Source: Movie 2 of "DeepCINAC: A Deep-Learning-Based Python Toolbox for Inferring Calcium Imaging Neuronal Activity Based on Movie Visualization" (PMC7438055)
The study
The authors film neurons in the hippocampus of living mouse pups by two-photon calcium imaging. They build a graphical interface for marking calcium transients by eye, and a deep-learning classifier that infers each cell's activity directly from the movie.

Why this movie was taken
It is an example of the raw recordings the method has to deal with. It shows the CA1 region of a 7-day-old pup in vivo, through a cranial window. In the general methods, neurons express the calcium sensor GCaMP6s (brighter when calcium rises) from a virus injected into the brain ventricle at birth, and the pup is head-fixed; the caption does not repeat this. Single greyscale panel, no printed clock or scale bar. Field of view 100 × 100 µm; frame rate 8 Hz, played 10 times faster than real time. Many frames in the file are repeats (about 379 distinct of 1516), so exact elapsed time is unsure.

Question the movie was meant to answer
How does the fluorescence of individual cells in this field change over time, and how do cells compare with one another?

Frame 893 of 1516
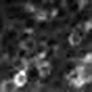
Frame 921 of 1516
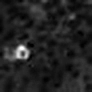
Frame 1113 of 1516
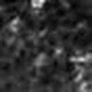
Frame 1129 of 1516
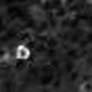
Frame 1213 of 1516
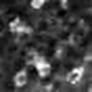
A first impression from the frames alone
One neuron moves from occasional transients to long trains between population bursts. Seen: the cell lights moderately and occasionally in the first half (41, 562, 621). It is then a very bright, nearly solitary ring at 921, 1037, 1081, 1129, 1253, 1340, 1433 and 1469, yet dark at several burst frames (893, 1213, 1493). It returns to dark at 1297, 1413 and 1513, so this is not a permanently calcium-loaded, dying cell. The rest of the field does not become similarly active. Inference: its private input, intrinsic excitability or inhibition may have changed, or it may be a cell type that fires outside synchronous events. The shift is large for one short recording and is not explained by the background.

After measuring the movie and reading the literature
One newborn-hippocampus neuron switches to firing between bursts
In one film of a 7-day-old mouse pup, one of 48 measured hippocampal cell signals went from flashing mostly with its neighbours' group bursts to firing far more often and almost entirely in the pauses between them, for a reason the film cannot show.

First, what could not be tested. There is no movement record, no cell-type marker, no longer film and no second pup of this age. The cause of what follows is therefore open, and it concerns one cell.

The newborn hippocampus alternates quiet stretches with bursts in which many cells light together. This film has about 15 bursts, seven before frame 710 and eight after. One cell changes how it relates to them.

In the first half it gives 12 transients, in the second 28, and its active time rises from 9% to 33%. Of 48 signals none rises more. Yet the rise alone is weak evidence: about p=0.04 for the cell itself and 0.047 once I correct for picking the largest of 48.

The change in timing is stronger. Early, 9 of 12 transients fall in bursts; late, 3 of 28 do, although bursts take up similar time. Its correlation with the rest of the field moves from +0.34 to -0.36. In 1,000 surrogates that let any of 48 signals win, none moved as far, and the sign reverses wherever I split the film from frame 600 to 920. It is active again within 18 file frames of every late burst. So the cell did not simply become busier: it largely stopped joining.

Some measurements go against this. Counting bursts joined gives 6 of 7 against 2 of 8, but a stricter burst threshold or a split at frame 920 removes significance. Two late bursts do contain events. A patch at the left edge, next to the cell, also becomes more active and brighter at rest and shifts weakly the same way, so something local may contribute.

Imaging faults are unlikely. The soma shape persists, the field stays registered, the touching somata do not brighten, and removing the 1.5-fold larger amplitude still leaves 24 events against 12.

The authors' caption says interneurons are present and Figure 2 probably shows this cell, in short excerpts without the shift. The other opened figures show workflow, scores or other data. The nearest paper I opened reports a reversal of coupling to movement, across days and in the pyramidal population. A single-cell reversal to bursts within one film is what remains new, but slow waxing and waning or a change of state remains at least as likely as a lasting switch. In Movie 1 cells drift too, though 0 of 38 reverses.

The deciding test is the full recording with movement and a GAD marker: does the cell rejoin the bursts?

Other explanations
1. Slow waxing and waning, or a brain-state/movement episode (about 0.55; may underlie the best explanation). FOR: one change in one film; rate p only 0.043-0.047; Movie 1 cells drift and signal (86,30) here falls 0.249→0.083. AGAINST: drift alone does not predict reversed burst coupling, not matched in 1,000 surrogates of 48 signals. Needs a longer film with movement: cannot be run.
2. Local focus or tilt drift (0.05; could add to amplitude). FOR: patch (5,58) rises in rest and activity; target rest +10%. AGAINST: soma (11,53) between them does not rise; gain-corrected events still double; focus would not reverse coupling.
3. Spill from a neighbour (0.02). AGAINST: soma-shaped footprint at early and late peaks.
4. Damaged, calcium-loaded or light-affected cell (0.05). AGAINST: returns to baseline, dark nucleus, fast decay. A mild light effect on excitability is untested.
5. Spike block at burst peak (0.03). AGAINST: calcium is low, not high, in most late bursts. Untested electrically.
6. Always burst-avoiding, merely quieter early (0.08). AGAINST: 9 of 12 early events are in bursts. FOR: only 12 early events, and the burst-joining counts are fragile to the burst threshold.
7. A local pair of sources changing together (0.1). FOR: the adjacent patch (5,58) is the only other signal active more in bursts early and more outside late. AGAINST: weak correlation with the target, 0.07 early, 0.19 late.

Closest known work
Nearest opened: PMC9363116 (passages read; Dard 2022, same group and preparation): before P9 interneurons and pyramidal cells are both activated after movement; median activity is stable over a recording; pyramidal cells switch from movement-activated to movement-inhibited over days. Same: age, region, method, a reversal of coupling. Different: population, across days, relative to movement. Left as new: one cell reversing its relation to bursts within one recording.
PMC9762703 (passages read; Graf 2022): population coupling per cell in Emx1+ pyramidal cells, P3-19. Same kind of measure; no within-recording reversal in the passages read; no interneurons.
PMC3952511 (passages read; Suzuki 2014): neurogliaform cells, including CA1, enter persistent barrage firing after strong drive. Same: history-dependent trains. Different: induced, older mice, continuous, different layer.
PMC3240177 (opening only): slow integration to persistent firing in slices.
PMC5363363 (opening only): behaviour-dependent firing of GABAergic projection cells in rat.
Adult interneurons silent in ripples: established knowledge, not checked in a paper here.

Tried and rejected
Drift, focus, local tilt, spill-over, gain alone and saturation: measured, do not explain the shift. Network-wide rise: field mean flat, 34.5-35.0 per quarter. Left-edge patch as a process of the same cell: weak, r 0.07 early, 0.19 late. Four-frame repeats: none found. Abrupt switch: not claimed, the rise is gradual. Burst-joining counts as main proof: dropped, because they depend on burst threshold and split. Positive control: the same signal measure finds a falling cell, (86,30).

